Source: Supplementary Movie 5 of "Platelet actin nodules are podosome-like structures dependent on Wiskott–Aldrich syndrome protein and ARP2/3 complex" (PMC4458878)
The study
The authors use electron, super-resolution and live-cell microscopy to study actin nodules, small F-actin structures seen in platelets during early spreading, and test the role of Wiskott–Aldrich syndrome protein (WASp) using knockout and mutant mice and patient platelets.

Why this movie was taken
It is part of the tests of platelet function under flow. Whole mouse blood, anticoagulated with heparin and PPACK and labelled with the fluorescent dye DiOC6 (shown in grey), is perfused at 37 °C through a glass capillary coated with fibrinogen, a ligand of the platelet integrin αIIbβ3, at a shear rate of 600 s⁻¹. Left panel: wild type; right panel: WASp knockout (KO). From earlier work, WASp-KO mice have a reduced platelet count but normal platelet size. The printed clock runs from 00:00 to 04:17 (apparently min:s; the caption says 4 minutes), over 100 frames, so about 2.6 s apart. Scale bar 10 µm.

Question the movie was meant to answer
How do platelets in wild-type and WASp-KO blood interact with a fibrinogen surface under flow, and does this differ between the genotypes?

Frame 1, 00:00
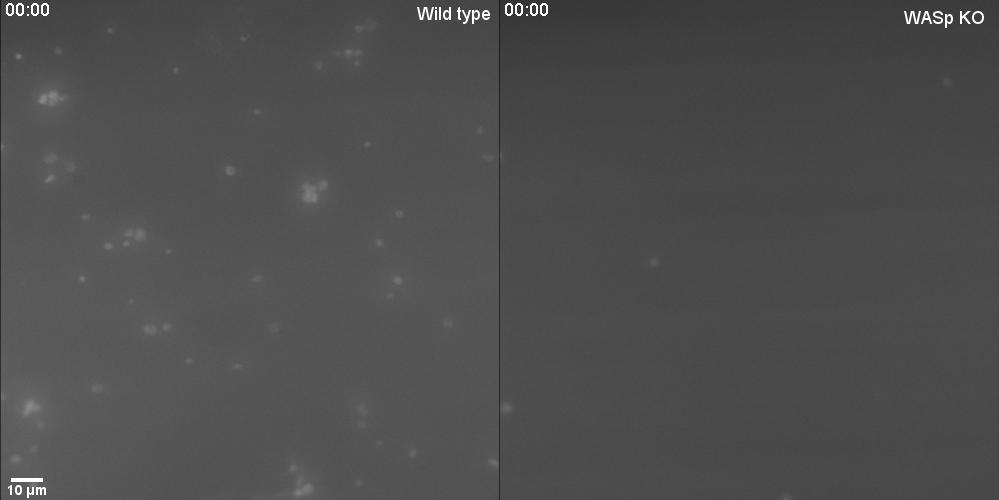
Platelets in flowing whole blood are being tested for how well they catch and hold on to fibrinogen. Red cells push platelets toward the wall, where αIIbβ3 can bind immobilised fibrinogen even before full activation; in other work, mouse platelets stripped of all integrins fail to adhere to fibrinogen under flow (PMC12396298). That binding also signals through Src-family kinases and Syk to reorganise actin and strengthen adhesion against drag. WASp activates the Arp2/3 complex, which builds branched actin, and the study links it to actin nodules. The comparison asks whether losing WASp changes capture, retention or clustering. PPACK blocks thrombin, so fibrin formation should contribute little.

Wild-type platelets already occupy the surface: roughly 55 DiOC6-labelled bodies, mostly single and about 2–3 µm across, with pairs and a few brighter clumps that suggest platelet–platelet contact. WASp-KO blood shows only about three to five isolated platelets and no clumps. Because free cells near the wall at 600 s⁻¹ would move hundreds of micrometres per second, these compact spots are probably tethered or slowed, though one frame cannot prove firm adhesion. The wild-type deposit also implies that perfusion began before the clock. The KO's low platelet count alone would reduce delivery, so sparse coverage does not yet show an adhesion defect; the fate of each platelet that lands will be more telling.

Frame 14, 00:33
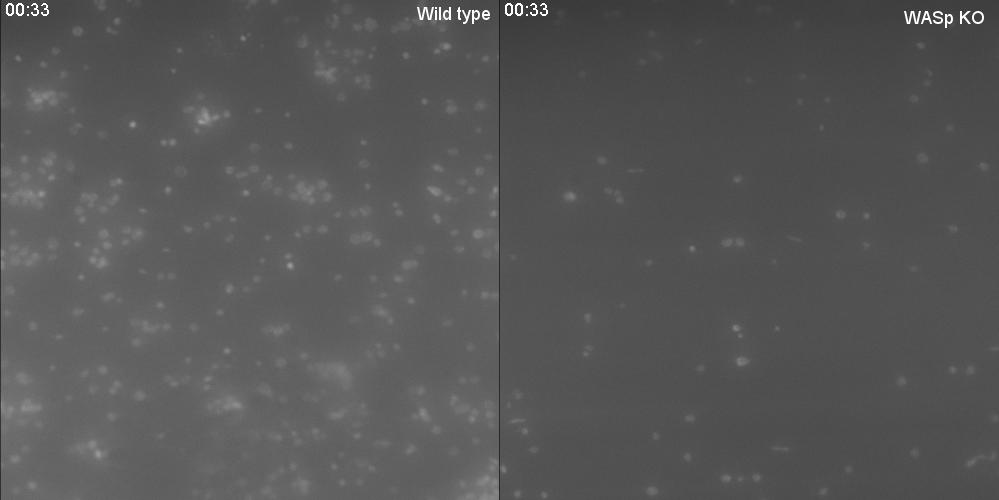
Both genotypes are capturing platelets, but wild-type platelets land faster and hold more firmly. The wild-type deposit grows from about 55 to roughly 300 cells, and over about 10 s some four in five of its platelets stay within about a micrometre, isolated ones included, as expected if enough αIIbβ3–fibrinogen bonds resist drag. Existing clusters widen, while new clumps appear abruptly near the end, probably arriving preformed. Hazy patches suggest platelets stacked above the focal plane.

KO platelets rise from a handful to about 70, so fibrinogen capture does not require WASp, and the near-empty start may partly reflect later blood arrival. Slipping is their usual behaviour rather than an exception: only about 20–40% stay in place over 10 s, and about half creep in one direction, presumably downstream, at more than 0.2 µm/s. A small KO cluster landing near 00:15 separates within about 8 s. Thin flow-aligned streaks persist from frame to frame, so they are bound cells or membrane rather than cells blurred in transit. Weaker actin-supported anchorage could explain the slipping; low platelet count could slow accumulation but would not readily explain it.

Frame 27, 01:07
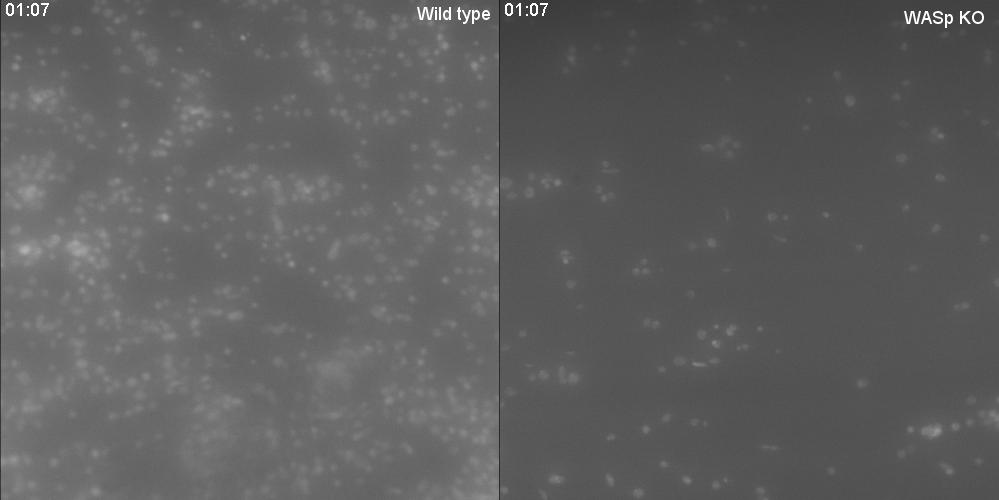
Wild-type platelets keep landing and staying, so fibrinogen coverage compounds. The count roughly doubles to nearly 600, though out-of-focus haze makes that approximate. Established clusters hold position, widen by adding neighbours and begin to merge. About 80% of the platelets present at 00:33 still hold their place half a minute later, and isolated ones stay too, so shelter from neighbours cannot fully explain the firm hold. Bound platelets probably recruit others by presenting fibrinogen on αIIbβ3 and releasing ADP and thromboxane, neither of which is visible here.

WASp-KO platelets rise only from about 70 to 115, because they land about a third as often and much of the capture is transient: fewer than one in ten keep their place over the same time, and those that remain bound creep about 5 µm downstream. Several groups appear suddenly, suggesting that they formed upstream, then drift in the same direction while loosening. One group creeps about 10 µm over 28 s; another, first seen around 00:39–00:41, stays bulky until 00:52 and has largely dispersed by 00:57. This repeated drift strengthens the case for weak anchorage, perhaps from poor actin reinforcement of integrin bonds. Low platelet count still explains some of the coverage gap, but not the slipping.

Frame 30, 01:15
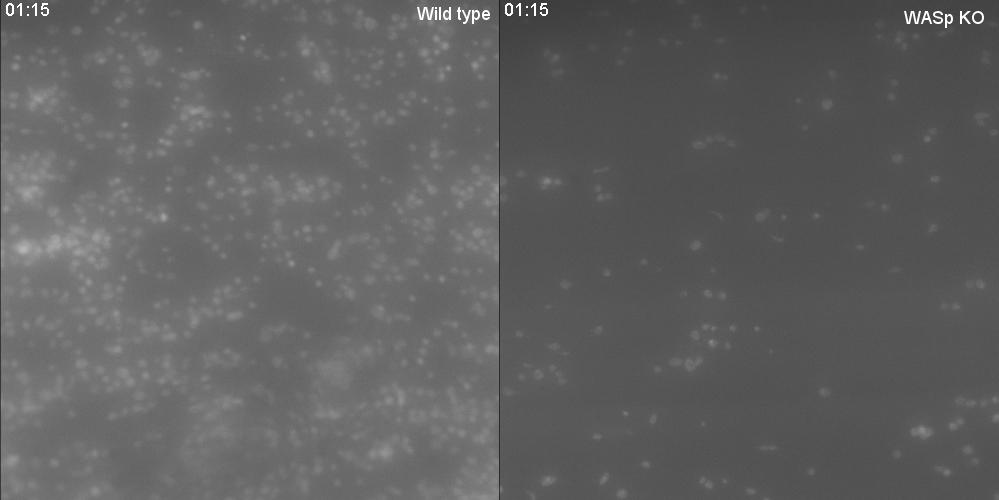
WASp-KO platelets are gaining and losing contacts at similar rates, so their coverage stays near 115–120 cells, the most in the movie so far. Only about a quarter stay within about a micrometre over these 8 s, against more than four in five wild-type platelets. Larger platelets or small groups travel 6–9 µm downstream in uneven steps, one moving about 5 µm between frames and then almost pausing, as if bonds fail and re-form. A group caught at 01:12 is mostly gone by 01:15, and other groups thin out or string apart. Yet several single KO platelets hold still, so WASp loss seems to make adhesion less dependable, not impossible; low platelet count cannot explain rapid release.

Wild-type platelets mostly keep their positions. One compact clump loosens and extends toward its downstream neighbour, closing the gap, so these aggregates can rearrange without being lost. Another appears at 01:12 and remains, somewhat broader, in the next frame.

The KO streaks differ in how firmly they are held: one near the lower edge barely moves and another creeps 2–3 µm. A third, slightly curved, lies across the flow and begins to swing round into line with it, as an edge-on disc held at one point might; the others could equally be stretched platelets or membrane tethers.

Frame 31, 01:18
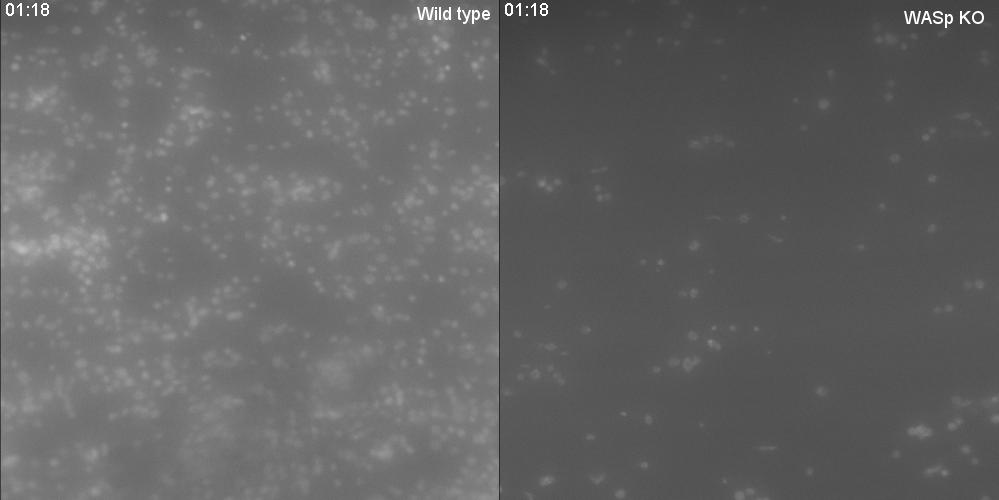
WASp-KO platelets are still slipping and turning over, so captured cells do not build lasting coverage; the count is about 110. Several probably move one to two platelet diameters downstream in under 3 s, and one spaced pair shifts about 2 µm together. A small group at the lower edge is lost, while new cells appear a little upstream of where it sat. Another group on the upstream side loosens and stretches out. Yet a row of small, compact KO platelets does not move at all, while many larger bodies nearby creep about a micrometre. Larger bodies should feel more drag, so bond strength may be sufficient for small loads but not larger ones; differences in activation could also explain this. The curved streak that lay across the flow now points along it.

Wild-type platelets mostly hold position, including isolated ones, and at least one gains a neighbour. Their clusters persist with little rearrangement. This interval supports a retention difference but cannot show whether actin nodules cause it, since actin is not labelled.

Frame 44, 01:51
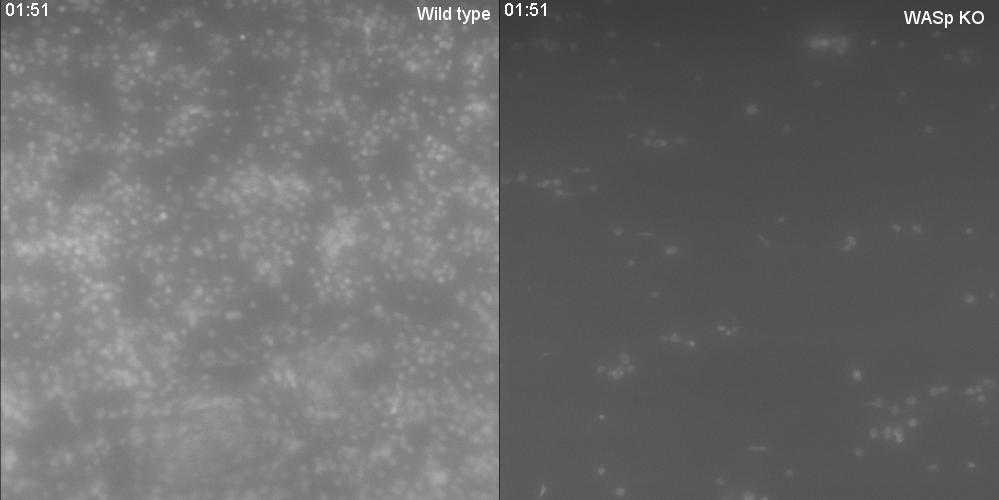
Over these 33 s the two surfaces diverge further, because WASp-KO platelets keep moving once bound while wild-type platelets stay. KO losses now exceed landings, and coverage falls from about 110 to about 90 while the wild-type count climbs past 900. One large KO body and a group below mid-field each creep roughly 20 µm downstream, the former covering most of that distance in about 10 s before slowing, as expected if adhesive bonds break and re-form under drag. A compact KO clump loosens into separate cells, a group near the downstream edge disappears, and another is caught near 01:46. Even the steadier KO contacts yield: two flow-aligned streaks slide about 3–5 µm, another swings across the flow again near 01:33–01:41 while it creeps, and the small-platelet row does not stay intact, so these are slower rather than permanently fixed.

Wild-type platelets still fill gaps, and isolated cells hold position. Clumps join abruptly near 01:25 and 01:46, the second over an existing chain, and both remain, so the deposit probably also grows by retaining aggregates. Spreading haze suggests stacking, though defocus may contribute.

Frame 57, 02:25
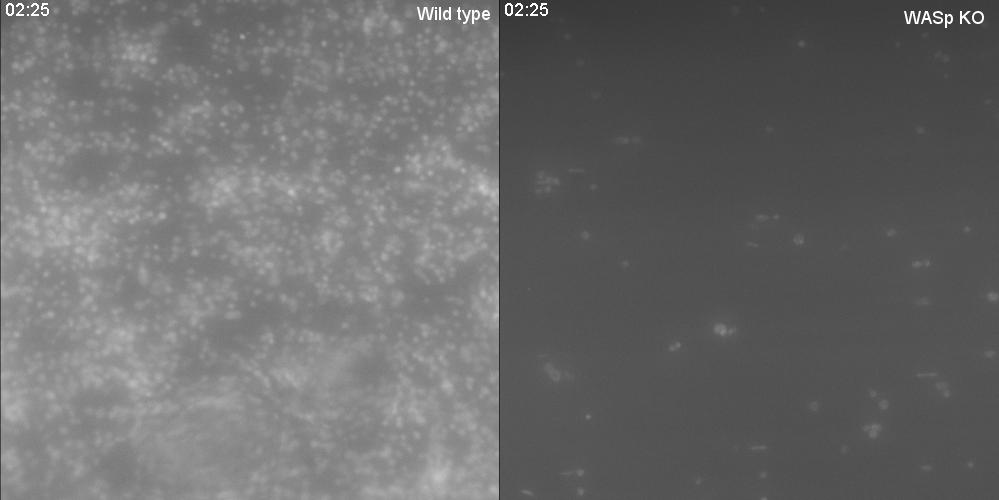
WASp-KO platelets keep detaching faster than new ones replace them: coverage falls from about 90 to roughly 70. Landings have slowed since the first minute, so delivery or capture may be declining as well as retention. The bright group on the upstream side is gone by 01:57, and the loose downstream group shrinks to a few cells. Another group lands around a streak at about 01:54, then thins away by 02:25, leaving the streak in place. One compact body creeps about 15 µm, and a loose group about 20 µm, fast at first and then more slowly, as if a few bonds keep failing and re-forming. A bright cluster caught at 02:17 is mostly gone one frame later. Loss and slipping again go beyond what a low platelet count explains.

Some KO contacts do hold: one small group stays put and gains cells by 02:25, and the two streaks that slid earlier now move less than 2 µm.

Wild-type isolated cells hold throughout, and new clusters build near the upstream edge. Yet a bright clump thins from about 02:02 into separate cells, so upper-layer platelet–platelet contacts are probably weaker than the attachment to fibrinogen beneath.

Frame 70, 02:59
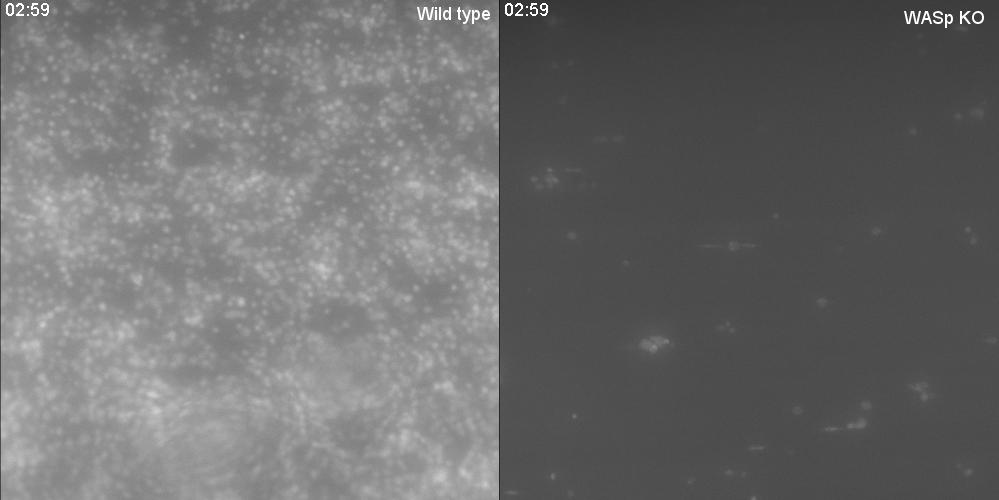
WASp-KO platelets are still being caught, but their contacts with fibrinogen and with each other keep failing, so coverage slips to roughly 55 cells. Those that stay bound now creep less, about 3 µm in 34 s against 5–6 µm earlier, perhaps because the loosest cells have already gone. The group near the downstream edge slides out of the field. At mid-field, two neighbouring sites fill and empty repeatedly: a bright clump leaves the upstream site between 02:49 and 02:51 just as another appears about 19 µm downstream. That may be one aggregate re-catching, perhaps on the few platelets that persist at each site.

One KO platelet creeps downstream until about 02:36–02:41, then nearly stops while a thin streak grows along the flow on both sides of it. A pulled membrane tether could explain the upstream part, but the downstream extension suggests stretched neighbours or another adhesive strand. Some KO platelets and the group near the upper downstream edge still hold.

Wild-type platelets remain anchored, including isolated ones. Aggregates join or thin locally, but gaps persist, so net surface coverage is probably approaching a plateau; haze hides any further stacking.

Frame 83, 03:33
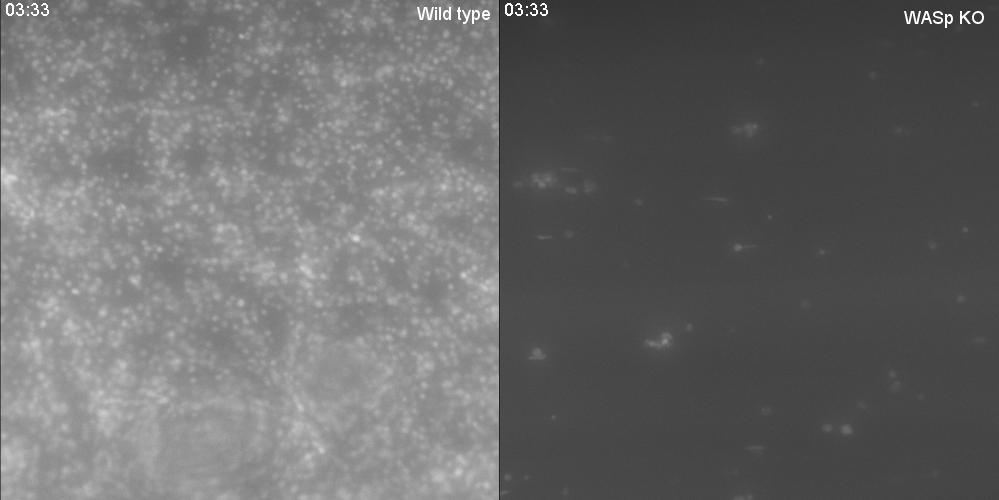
WASp-KO platelets now land about as often as they leave, so coverage fluctuates around 50–65 cells instead of falling steadily. The mid-field clump shrinks by 03:04, is bulky again by 03:17 and thins by 03:33, again suggesting that a few persistent platelets catch passing cells but cannot keep them. The lower group on the upstream side likewise gains cells by 03:22, then drops to two. Yet some KO contacts last: the upper group near the downstream edge holds for all 34 s and gains cells on its upstream side, and another upper group builds from about 03:20.

The streaked KO platelet loses its downstream strand first: by 03:04 that strand is a separate curved body swinging across the flow, probably another platelet seen edge-on. The platelet then slides about 7 µm and is gone by 03:28, while the upstream streak stays behind and a new cell is caught beside it by 03:33. The streak is therefore anchored independently of the cell it trailed. Several new flow-aligned streaks appear by 03:09 and some persist; drawn-out membrane or edge-on cells would both fit.

Wild-type platelets stay anchored and partly fill one gap. Their upper-layer haze thickens at the downstream edge but thins on the upstream side, supporting a near-plateau in surface coverage with continuing exchange above it.

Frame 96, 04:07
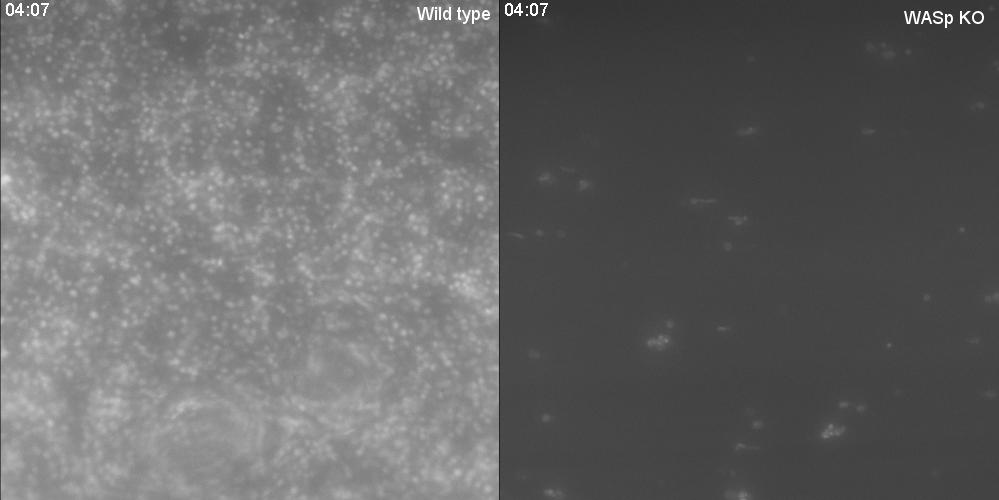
WASp-KO platelets keep being caught and lost at about equal rates, so coverage stays near 50–60 cells. The upper group near the downstream edge, which had looked like a lasting contact, fluctuates, is bulky again at 03:56, then drops to two small remnants by 04:01. The mid-field clump swells until 03:48 and thins by 03:51–03:56 without leaving its site, so its founders apparently hold better than the cells they recruit. As one upper group thins by 03:38, another swells upstream of it on the same flow line; since released cells cannot travel against the flow, these are fresh arrivals rather than re-caught ones. The lower group on the upstream side does grow and last, so stable contacts remain possible.

One KO streak near the downstream edge turns from along the flow to across it by 03:41–03:48 and back by 03:51, which a drag-pulled tether would not do; it is more probably a discoid platelet seen edge-on and pivoting on a small attachment.

Wild-type surface coverage is close to steady. A bright body disappears by 03:48 and a small gap persists, while a hazy aggregate builds and stays near the upstream edge, consistent with continuing exchange above a firmly held base.

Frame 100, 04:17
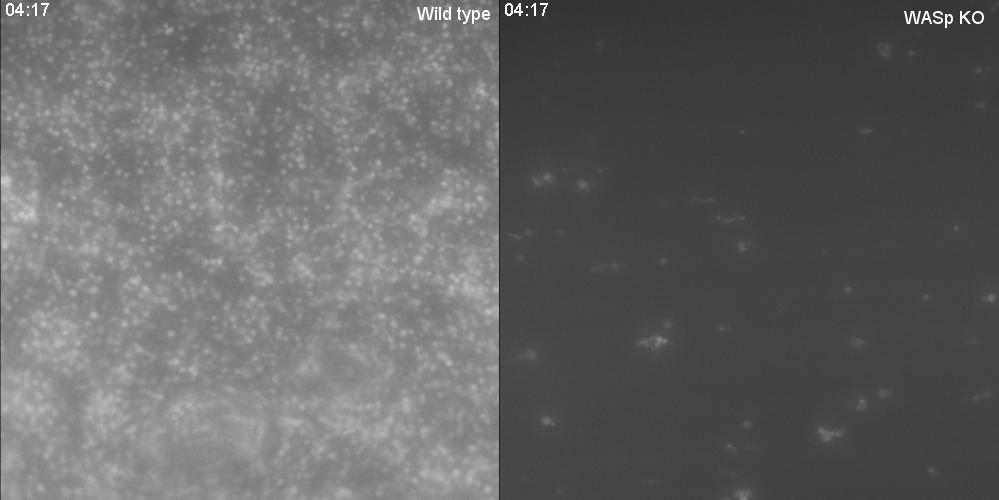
WASp-KO platelets end the recording as they have been since about 03:00, caught readily but kept poorly, with coverage at about 50–60 cells. The two remnants of the upper group near the downstream edge collect cells again, supporting the idea that a few better-anchored founders repeatedly recruit platelets they cannot hold. A pair caught away from any group at 04:12 is gone by 04:14, and a streaked cluster thins until mainly its streak remains. The mid-field clump and the lower group on the upstream side keep their sites and spread along the flow, so some KO adhesion does resist drag.

Wild-type surface coverage barely changes, and a short row of platelets holds throughout, while one mid-field upper-layer patch thins and aggregates broaden at the downstream edge and toward the upstream side.

Across the movie, WASp loss permits capture but impairs retention. Low platelet count probably adds to the coverage gap without explaining release; a link to failed actin reinforcement or missing nodules remains inference, since actin is not labelled.

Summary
Flowing blood delivers platelets to the wall, where αIIbβ3 binds fibrinogen. A platelet stays only if its bonds outlast drag, which in other work depends on signalling that reorganises actin. Wild-type platelets both land and hold: about 55 cells at 00:00 become roughly 300 by 00:33, nearly 600 by 01:07 and over 1,200 by 02:59, when coverage nears a plateau (later counts are approximate because of crowding and haze). Isolated cells and clusters keep their positions and gaps fill. Haze suggests that platelets stack and exchange above a firmly held base, though defocus blurs that layer.

WASp-KO platelets rise from three to five cells to about 70 at 00:33 and a peak near 115–120 at 01:07–01:15. Most creep downstream, typically at 0.1–0.2 µm/s and in some cases 10–20 µm or more, and groups loosen or vanish, so coverage falls to about 70 by 02:25 and fluctuates around 50–65 from 02:59 to 04:17. A few KO contacts last, though even these usually creep. Weak actin reinforcement of integrin bonds probably contributes, but actin is not labelled here.

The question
Both genotypes capture platelets on fibrinogen, but they differ strongly in accumulation and retention. The movie answers this clearly for these two samples and only partly for the genotypes in general, because it shows one field of each and no replicates. Wild-type cells build a nearly continuous deposit, whereas KO cells remain sparse and turn over. From 00:33 to 01:07, KO platelets land about a third as often; about 80% of wild-type but fewer than 10% of KO platelets keep their place for half a minute. The low KO platelet count, and perhaps later blood arrival, could explain much of the landing gap but not the slipping or rapid release. Lack of neighbours is also a poor explanation: isolated wild-type platelets already hold in the first 30 s, when the field is as sparse as the KO ever becomes. Less agonist released upstream could still matter. In the study's companion movie on collagen at 3000 s⁻¹, most KO platelets hold position, so their poor hold depends on the surface or conditions. The movie cannot show whether missing nodules are the cause.

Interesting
KO groups repeatedly fill and empty at the same sites, and by 03:33–04:17 more of the remaining cells sit in groups. A few better-anchored founders may recruit cells they cannot hold. I am moderately confident of the refilling and less so of founder identity. Sparse dual-colour labelling with a P-selectin or activated-integrin marker would test it.

KO platelets show thin streaks, some lasting minutes. Several turn across the flow and back while held (01:05–01:41, 03:04–03:20, 03:41–03:51), which suggests edge-on discs or elongated cells pivoting on a small attachment; one streak stays after the platelet beside it slides away by 03:28, so some may instead be membrane or separate cells. The pivoting is certain and the identity is not; wild-type crowding may hide similar ones. Membrane imaging in 3D, stopping the flow, and count-matched wild-type blood would separate these.

KO coverage falls from about 01:15 while capture continues. Landings drop by a third to a half between the first minute and 01:51–02:59, and losses outpace them, so both delivery and retention may change; the diffuse background also dims, which fits less labelled blood but does not prove it. Remaining KO cells creep more slowly late on, yet long-tracked cells do not consistently slow with age, so loss of the loosest cells explains this at least as well as maturing bonds. Landing rates and dwell times, measured in count-matched blood with and without added ADP, would distinguish them.

